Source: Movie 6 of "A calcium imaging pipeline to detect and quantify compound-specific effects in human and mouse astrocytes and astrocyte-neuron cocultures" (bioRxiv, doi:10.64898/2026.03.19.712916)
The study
The authors film calcium signals in cultured mouse astrocytes, with or without neurons, and in human astrocytes made from two induced pluripotent stem cell lines. They detect individual calcium events with software and compare recordings before and after adding compounds.

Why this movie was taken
It is part of the test of ATP, a purinergic receptor agonist, on human ioAstrocytes (bit.bio), grown without neurons. Cells are loaded with the calcium dye Cal520-AM (2 µM; brighter when calcium rises). Single panel, widefield, 40x air objective, 37°C. Intensity is shown in false colour, apparently dark purple for dim to pale yellow for bright. The printed label reads "Baseline" in the first frame and "ATP" in the last (50 µM). Astrocyte recordings were taken at 300 ms per frame; no clock is printed, and playback speed and any gap between the two parts are not stated. Scale bar 100 µm.

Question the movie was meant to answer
Does the calcium signal in these human astrocytes differ between baseline and ATP, and if so where, how soon and for how long?

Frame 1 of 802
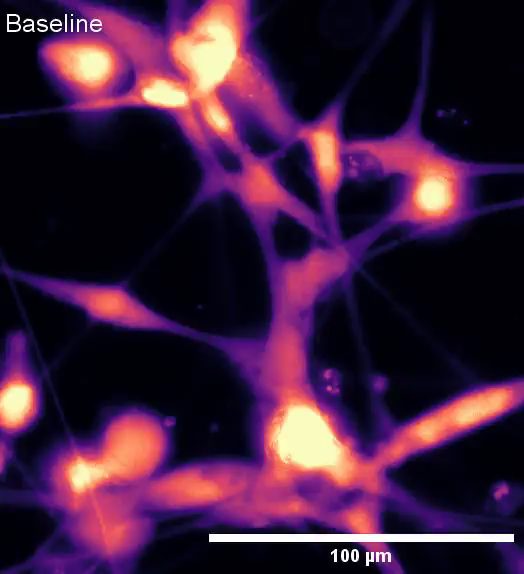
These human iPSC-derived astrocytes form a sparse network without neurons: spindle-shaped and branched cell bodies send out tapering processes, some only thin threads, that meet neighbouring cells and converge at shared crossing points. Cal520 fills both bodies and processes, so it can report cytosolic calcium in each. In astrocytes generally, pumps keep resting calcium near 100 nM by moving it into the endoplasmic reticulum and out of the cell. Extracellular ATP, a natural signal between glia and from damaged cells, activates Gq-coupled P2Y receptors; IP3 then opens store channels and calcium floods the cytosol, while P2X channels can admit it from outside. Gap junctions and released ATP can spread the signal. The experiment asks whether added ATP drives such a response here, in which cells and for how long.

For now the cells are at baseline, before ATP. Compact, rounded bodies already shine near the top of the scale, while flatter bodies are intermediate and processes dim. One frame cannot show whether the bright cells hold high calcium, since Cal520 is not ratiometric and thicker or more heavily loaded cells also look brighter in widefield; some rounded ones may be stressed. Each cell's own change over time will be the useful measure.

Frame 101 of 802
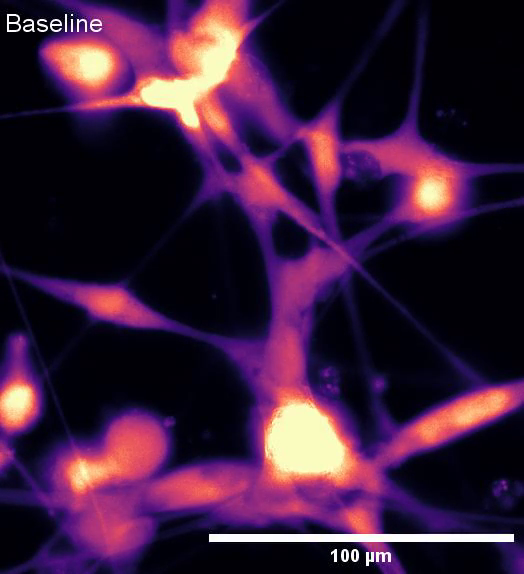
The astrocytes are spontaneously active before ATP, each on its own schedule. The large rounded cell low in the network, whose core is already at the display ceiling, raises its calcium further: its saturated area grows by about two thirds within 5 s and stays large, so oscillations on that plateau would be hidden. Meanwhile a thin process at the left edge carries a transient: the segment near the lower-left cell body brightens first, then the stretch farther along, and the whole process dims again. This order suggests a travelling wave, probably IP3-receptor release relayed from store to store. If no frames were skipped, it covers nearly 80 µm in about 8 s, or 10 µm/s, close to the 9–23 µm/s measured for waves in other cultured astrocytes (PMC5640625).

Later, a small cell beside the upper cluster brightens and its signal extends into one process. Several seconds after that, a long thin thread beyond the central crossing lights up and its signal moves inward to the crossing, apparently from a source outside the network's centre, just before the small cell's short branch fires. Many bodies barely change, arguing against one network-wide wave. ATP's effect must therefore be judged against this ongoing activity.

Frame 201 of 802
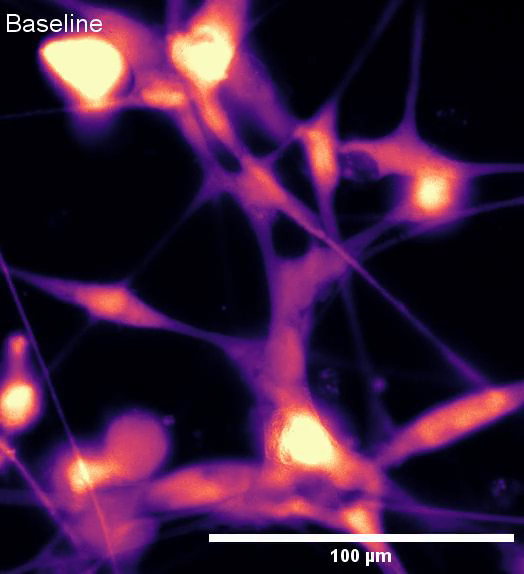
Still before ATP, the astrocytes keep signalling asynchronously, and some of them recover. The large rounded cell low in the network slowly comes off its plateau, its saturated area shrinking by half, so calcium is probably being pumped back into the ER and out of the cell. The small cell beside the upper cluster dims sooner.

As it dims, the neighbouring slender process brightens near the cluster. The stretch down to the central crossing and a faint step in the distal thread follow or accompany it within about 2 s, too close together to read a direction. The process then fades, and late in the interval its far thread begins to climb again before the part nearer the crossing does. A hand-off from the small cell is possible, but the order here does not show one. The left-edge process fires again, its segment near the cell body first and the far end about 9 s later, which strengthens the travelling-wave reading. A small cell nearby peaks, then its stalk brightens.

The upper-left rounded cell now rises to fill with signal at the display ceiling, and a body in the upper cluster rises too. The upper-left cell's large rise shows that at least some rounded cells still regulate calcium dynamically. Many other bodies stay steady.

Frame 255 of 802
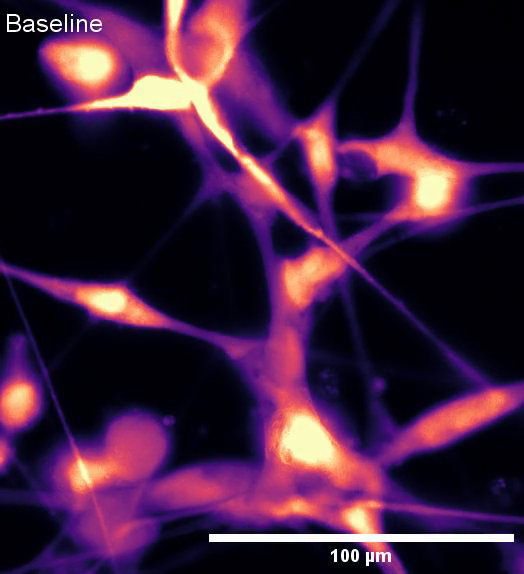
Still before ATP, the astrocytes send a stronger wave through the upper network, running inward. The distal thread of the slender process brightens first, then the stretch around the central crossing, then the part near the upper cluster, and finally the part beyond it at the top edge. The stretch of about 65 µm from the thread to the cluster lights in 3–4 s if no frames were skipped, roughly 18 µm/s, which suits IP3 receptors relaying release and lies within the range for waves in other astrocyte cultures (PMC5640625). Early in the movie the thread also lit before the crossing, so this path may have a favoured starting end, perhaps a cell out of view.

The small cell beside the cluster begins a modest rise while the wave is still at the crossing, then floods several seconds after the wave reaches the cluster, body first and then its outward process. The wave may have boosted it through gap junctions or released ATP, but its earlier rise means it could also have fired on its own.

Meanwhile, the bottom-edge cell fires and saturates, and the rounded cluster body, then the upper-left and left-edge cells, recover, probably by pumping calcium away. Late on, the left spindle cell and the body below the crossing rise, so large multicell activity needs no added ATP.

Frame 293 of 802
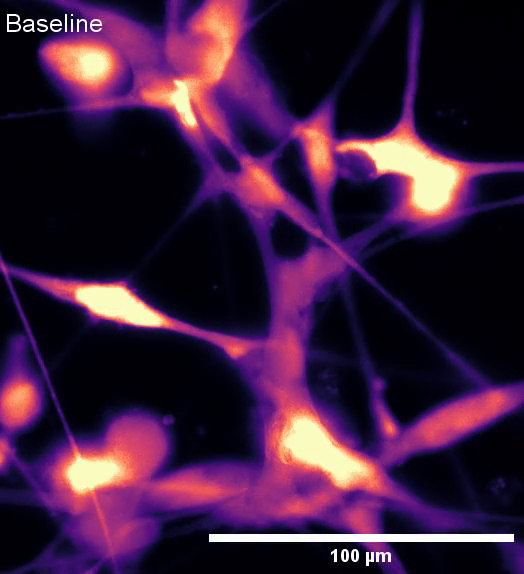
Still at baseline, the astrocytes pass from one set of active cells to another. The wave through the upper network ends unevenly: the small cluster cell loses calcium first from its outward process, then from its body, while its short branch fires as the body's high-calcium area is shrinking, a few seconds before its core fades. This repeats the body-then-branch order seen earlier. Calcium simply diffusing out of the body would probably not leave the branch brighter than its source, so the branch likely releases from its own ER, though it could belong to an overlapping neighbour. The slender process holds its signal longer, then drops within a few seconds, presumably as pumping overtakes release. The body below the crossing also recovers.

Meanwhile, the upper-right branched cell, which had been climbing slowly for about 10 s, accelerates and fills at the display ceiling over roughly another 4 s, if no frames were skipped. A slow ramp followed by a faster rise fits small releases that reach the threshold for regenerative IP3-receptor release. The left spindle cell also saturates, its inward process brightening later, and the low rounded cell's high-calcium area spreads outward again. The lower-left body fires last. These separated sites show no single wavefront, so local triggers remain likely.

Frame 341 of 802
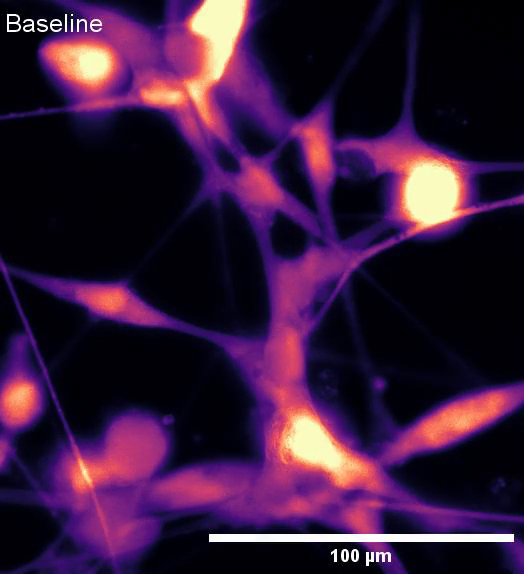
Still before ATP, the astrocytes hand activity on again: one set recovers while other cells fire. The lower-left body peaks, then clears within a few seconds once its fall begins, if no frames were skipped. Its attached round neighbour barely changes, so contact alone does not pass the signal on. The left spindle cell clears from its ends inward, leaving the central swelling brightest. Thin regions have more membrane and pumps per volume, though the thick centre also looks brighter in widefield.

In the upper-right cell, the arm and processes dim while the rounded part expands at the ceiling. My single "branched cell" may therefore be two overlapping cells. Beneath it, a process brightens from the right edge to the central crossing, then into a thin branch beyond, covering roughly 75 µm in about 6 s. This fits a relayed IP3-receptor wave that probably began out of view. The upper cluster body likewise fills from the top edge downward, then the process below it brightens, so some "spontaneous" events may be inputs from unseen neighbours.

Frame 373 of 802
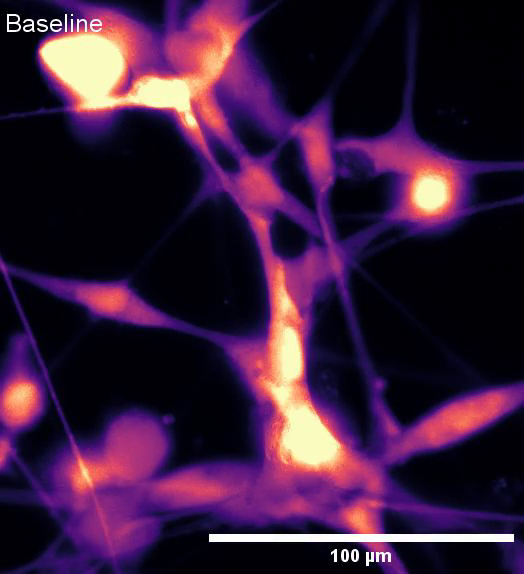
Still before ATP, activity now seems to move from neighbour to neighbour. As the upper cluster body clears its calcium, the small cell beside it floods and its outward process fills toward the upper-left rounded cell. That cell's core was already at the display ceiling; its saturated area now grows about fivefold within some 4 s, while the small cell's short branch fires. Gap junctions passing IP3, or released ATP, could explain this order; chance timing remains possible.

A separate wave descends through a slim cell in the central column, lower than the flat body that fired earlier beneath the crossing, which stays dim: its upper process lights first, then its swelling saturates, covering about 45 µm in 3–4 s if no frames were skipped. The seam with the low rounded cell brightens next and that cell's high-calcium area grows, though its right arm dims. Simultaneously, a thin process lights from its lower end near the right-hand spindle cell up through the crossing, so waves run opposite ways on adjacent paths. The right-edge process and upper-right rounded cell recover, probably through pumping.

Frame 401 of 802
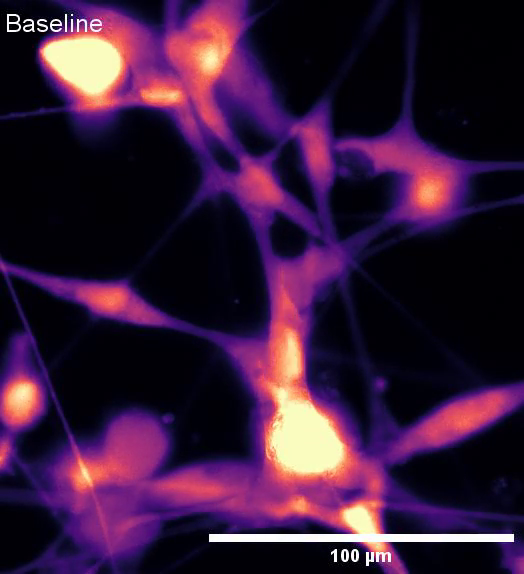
Still at baseline, the astrocytes extend the sequence that came down the central column. The low rounded cell fills further, its saturated area nearly doubling in about 6 s and spreading down and to the left, and the cell at the bottom edge, about 25 µm away, climbs to the display ceiling within about 3 s if no frames were skipped, as it did once before. A patch beside it brightens more gradually. IP3 passing through gap junctions or released ATP could link these cells. However, the bottom-edge cell was already creeping upward before the low cell filled, and the tissue between them stays fairly dim, so the low cell need not be the trigger.

Behind this activity, calcium clears: the slim cell in the column loses it from its upper process first, then its swelling, repeating the ends-first recovery. The small cluster cell and the upper-right rounded cell also recover, presumably by pumping. The low cell stays largely saturated, so continued release or calcium entry may be balancing removal, while the upper-left cell starts to retreat from its maximum. A spot in the upper cluster body rises only slightly and briefly after its recent recovery.

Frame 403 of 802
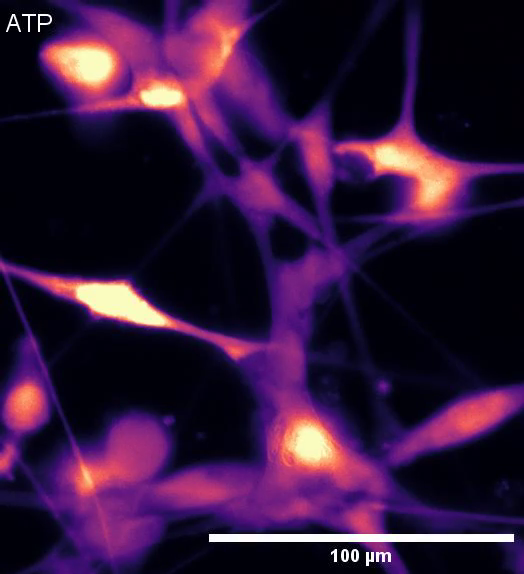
The label now reads ATP, but the astrocytes show no uniform calcium flood: some cells are high and others have recovered. The left spindle cell is at the display ceiling, with signal reaching the foot of its inward process. The small cluster cell's body and the upper-right arm are also brighter. P2Y receptors driving IP3-dependent release could explain this, but all three fired at baseline too, and nothing in the field yet marks the arrival of ATP, so ordinary activity is at least as likely.

Meanwhile, the slim cell in the central column and the bottom-edge cell are much dimmer, and the low and upper-left rounded cells have smaller saturated areas. The low cell's long plateau was therefore at least partly reversible, presumably through calcium removal.

Such large changes in so many cells within one step, together with a slight shift of the network, point to an unrecorded gap between the two recordings. These changes therefore cannot be timed, and they give no ATP latency. An early peak may have been missed, or ATP may not yet have reached the cells; the following frames must separate those possibilities.

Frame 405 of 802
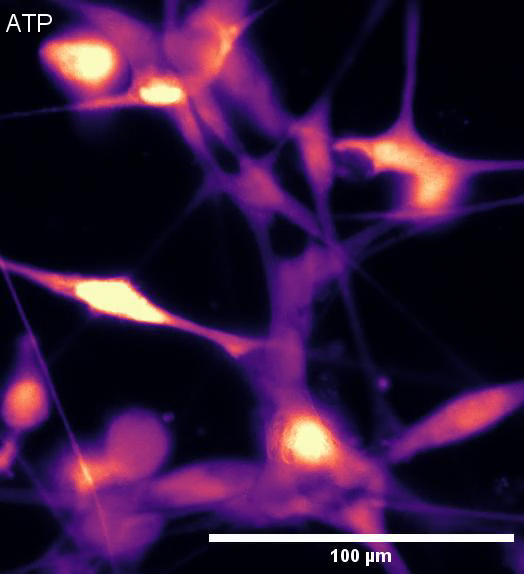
The astrocytes hold their calcium levels over these two frames, about 0.6 s if none were skipped, and no cell starts a clear new ATP response. The left spindle cell and small cluster cell stay at the display ceiling, the low and upper-left rounded cells keep their bright cores, and the dim bodies around the crossing stay dim. The network shifts together by about 1 µm, which is field motion and not cell migration or a calcium change.

Such a short quiet stretch says little about ATP. In other astrocytes, P2Y receptors, phospholipase C and IP3 typically need about a second to several seconds to raise calcium, so a response could still be building, or its peak could already have passed. Further rises in saturated cells would also be hidden.

Because the field is still moving, the displacement I noted at the label change is weaker evidence for an unrecorded gap; the abrupt brightness changes remain the better clue.

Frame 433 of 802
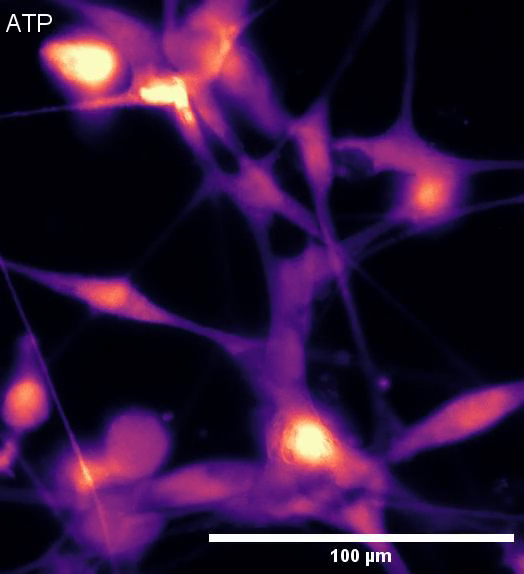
Under the ATP label, the astrocytes' main change so far is recovery. The left spindle cell loses its calcium over about 7 s (if no frames were skipped): its saturated area shrinks steadily from the processes inward while the central swelling stays at the ceiling for most of that time, and then the swelling itself fades, as it did at baseline. The upper-right arm dims first and the rounded part follows, leaving a small bright core. Removal by pumps presumably now exceeds release, so if ATP is already present it is not holding calcium high in these cells.

The small cluster cell instead extends its activity: its saturated area spreads and its short branch fires while the body is still at the ceiling, as in its baseline events. The thin process below the crossing also brightens modestly late on.

About 9 s into this recording there is still no shared rise, and new activity is sparse even by baseline standards. A synchronous response may have passed in a gap, or ATP may not have reached the cells; the spindle's earlier peak could be either ATP-driven or spontaneous.

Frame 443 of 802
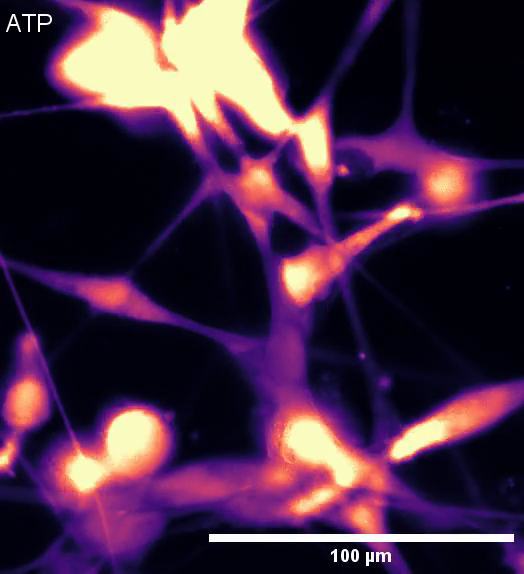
The astrocytes now respond together, as expected if ATP has just reached them. First, the upper-left and upper-right rounded bodies swing about 13 µm within one step while the flat cells stay put, then drift back, probably because fluid from the addition pushes loosely held cells. About 2 s later, if no frames were skipped, the upper cluster starts rising. Within roughly another second it saturates, along with both lower-left rounded cells, the low cell's arm, the inner end of the right-hand spindle and a process at the crossing.

These cells are too far apart for one relayed wave at the speeds seen earlier, so dissolved ATP acting on P2Y receptors and IP3-dependent release fits better, though flow itself can raise calcium in astrocytes (PMC5864927). The left spindle, which fired recently, and the upper-right branched cell stay low: refractory stores, fewer receptors or later arrival are possible.

Because the disturbance and the shared rise come about 10–12 s after the label changed, the scattered activity in between was probably still spontaneous. The rounded upper-right body shifting off its branched neighbour supports two overlapping cells.

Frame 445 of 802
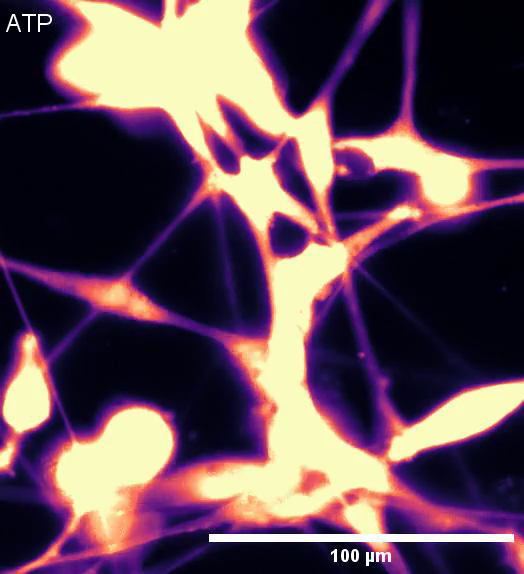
The ATP response now takes in nearly the whole astrocyte network. The column of flat cells below the crossing, the bodies along the bottom, the right-hand spindle, the left-edge cell and the upper-right branched cell all reach the display ceiling, and many thin processes brighten too. The saturated share of the field nearly triples, from about 7% to 20%, within roughly 0.6 s. This steep recruitment comes about 3 s after the rounded cells were pushed, which leaves P2Y receptors time to act through IP3; staggered by cell, it needs no missing frames. In fetal human astrocytes ATP acts entirely through P2Y receptors despite P2X messenger RNA (PMC5601250), so fast P2X entry is possible here but not required. So many sites fill at once that I would not read a wave direction from this step.

A display change is unlikely to explain it, because cells cross the ceiling unequally: the left spindle and the flat body beneath the lower-left rounded cell remain below it while their neighbours saturate.

The upper-right branched cell's earlier silence was therefore delay, not unresponsiveness. The left spindle, which fired recently, has so far risen only moderately; brief IP3-receptor refractoriness, fewer receptors or simple lag could explain that. Saturation hides peak sizes elsewhere.

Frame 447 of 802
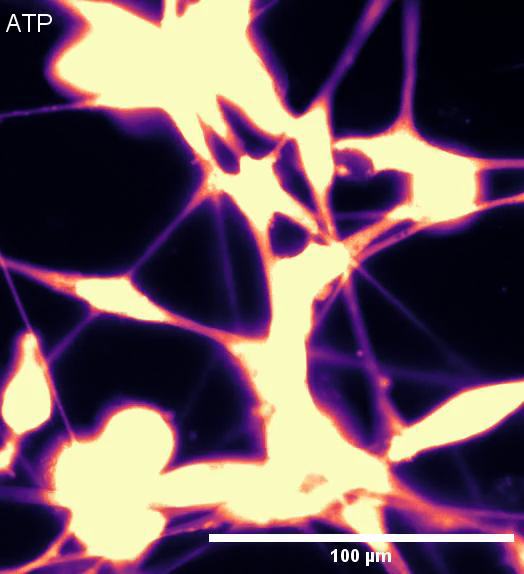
The ATP response now recruits its late responders, while every cell that saturated earlier stays at the display ceiling. The left spindle climbs from intermediate to the ceiling in its central swelling, and its inward process brightens. A flat body beneath the lower-left rounded pair and the arm linking that pair to the base of the central column also fill, and the gap below the upper-right rounded cell closes as its neighbouring process brightens. A faint thread between the column and the right-hand spindle emerges, so fine processes respond too.

This takes about 0.6 s if no frames were skipped. The late sites are scattered, which argues against one relayed wave and suggests that cells reach the threshold for IP3-driven release at different times, depending on receptor number, store state or ATP arrival.

The left spindle was therefore lagging rather than giving a smaller response, so its stores were not badly depleted by its recent firing, although brief IP3-receptor refractoriness could explain the lag.

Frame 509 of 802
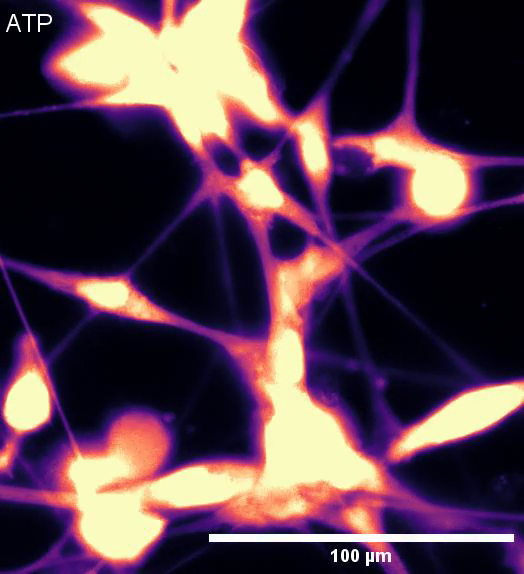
The astrocytes hold the shared ATP response for several seconds, then begin clearing calcium without a visible wave. Nearly every body stays at the display ceiling for at least 6 s, if no frames were skipped. Thin processes and cell margins then dim first, leaving bright centres, as in the ends-first baseline recoveries. Desensitizing P2Y receptors and emptying stores probably let pumps overtake release, while store-operated entry may hold calcium up: in fetal human astrocytes the sustained phase of the ATP response disappears without external calcium (PMC5601250). The decline is far slower than the recruitment.

Recovery differs between cells. The top of the central column and the upper of the lower-left rounded cells leave the ceiling late in the interval, while the lower of that pair, the triangular body at the column's base, the right-hand spindle and much of the upper cluster remain saturated after about 19 s. The upper rounded cell and upper cluster both responded early, so response order does not set recovery order.

The bright oval just above the crossing is a flat, star-shaped cell of its own lying beneath the slender process, which crosses it; a second oval belongs to an upright spindle beside it.

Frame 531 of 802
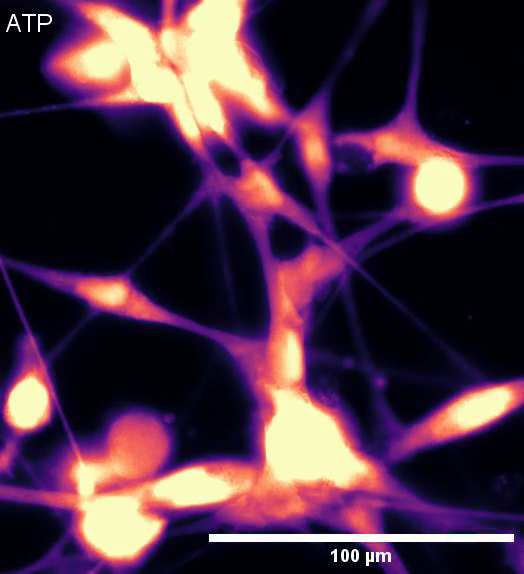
The astrocytes keep clearing ATP-evoked calcium smoothly, each at its own time, about 26 s after the shared rise if no frames were skipped. The flat star-shaped cell just above the crossing, the upright spindle beside it and the upper-right branched cell all leave the display ceiling over roughly 6 s. The right-hand spindle dims from its inner end, leaving a bright core. The upper cluster now resolves into several elongated cells, its left lobe falling sooner than its neighbours. Pumps probably outpace a waning IP3-driven release across the network, while residual release or entry may slow the fall.

The triangular body, the lower of the lower-left rounded cells, the left-edge cell and the upper-right rounded body remain saturated. These are compact or probably thick, so they may cross the ceiling later without clearing more slowly.

No cell starts a fresh transient, unlike comparable baseline stretches. Partly emptied stores or refractory IP3 receptors could be suppressing local events, though saturation would hide some.

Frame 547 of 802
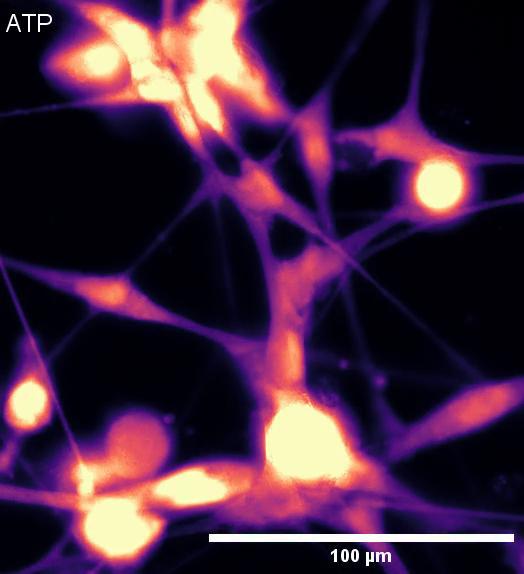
The astrocytes go on clearing ATP-evoked calcium, each on its own schedule. About 27 s after the shared rise, the right-hand spindle leaves the display ceiling and falls by about 40% within roughly 4 s, if no frames were skipped, then slows. The left spindle, the star-shaped cell above the crossing and the upper-right branched cell, which left the ceiling earlier, fade by only about a fifth in the same time, and the upper of the lower-left rounded cells made its own sharp drop some 10 s before. A shared cause such as ATP breakdown or dye bleaching would not easily stagger the cells in this way, so release or calcium entry probably shuts down at a different moment in each, letting pumps take over. The right-hand spindle's oval core, perhaps the nuclear region, falls with the surrounding cytoplasm.

The triangular body loses signal from its lower corners, leaving a rounded saturated centre, and gaps widen in the upper cluster. The lower of the lower-left rounded cells and the upper-right rounded body stay saturated, though their bright areas shrink a little. No fresh transient appears, so the quiet period continues.

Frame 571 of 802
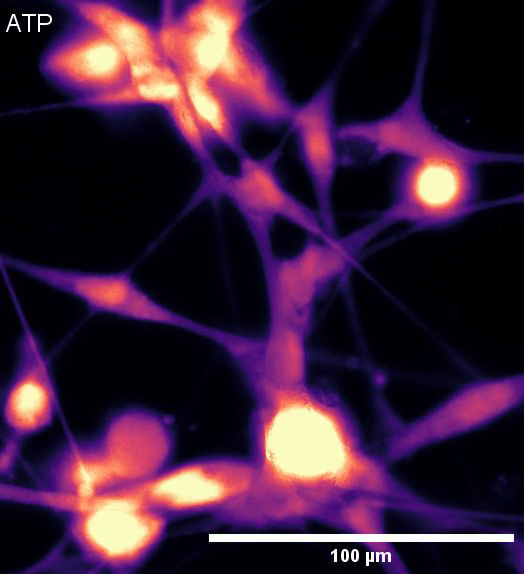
The astrocytes move further into recovery, with the cells that stayed high longest now falling most. In the upper cluster, the right lobe comes off the display ceiling gradually over about 7 s, if no frames were skipped, until only a small saturated core remains and its neighbours separate into distinct bodies. The oval bright region low in the central column fades towards the level around it. The saturated areas of the left-edge cell, the lower of the lower-left rounded cells and the upper-right rounded body also shrink, so these cells are clearing calcium too.

Cells that recovered earlier, such as the left spindle, the star-shaped cell above the crossing and the upright spindle, change by a tenth or less. Their pumps may be nearing balance with leak and residual entry, or they may be close to resting calcium. Bleaching could add a slow fade but would not produce this uneven one.

Still no new transient appears about 38 s after the shared rise. With most bodies now below the ceiling, saturation is a weaker explanation, which favours real suppression by depleted stores or refractory IP3 receptors.

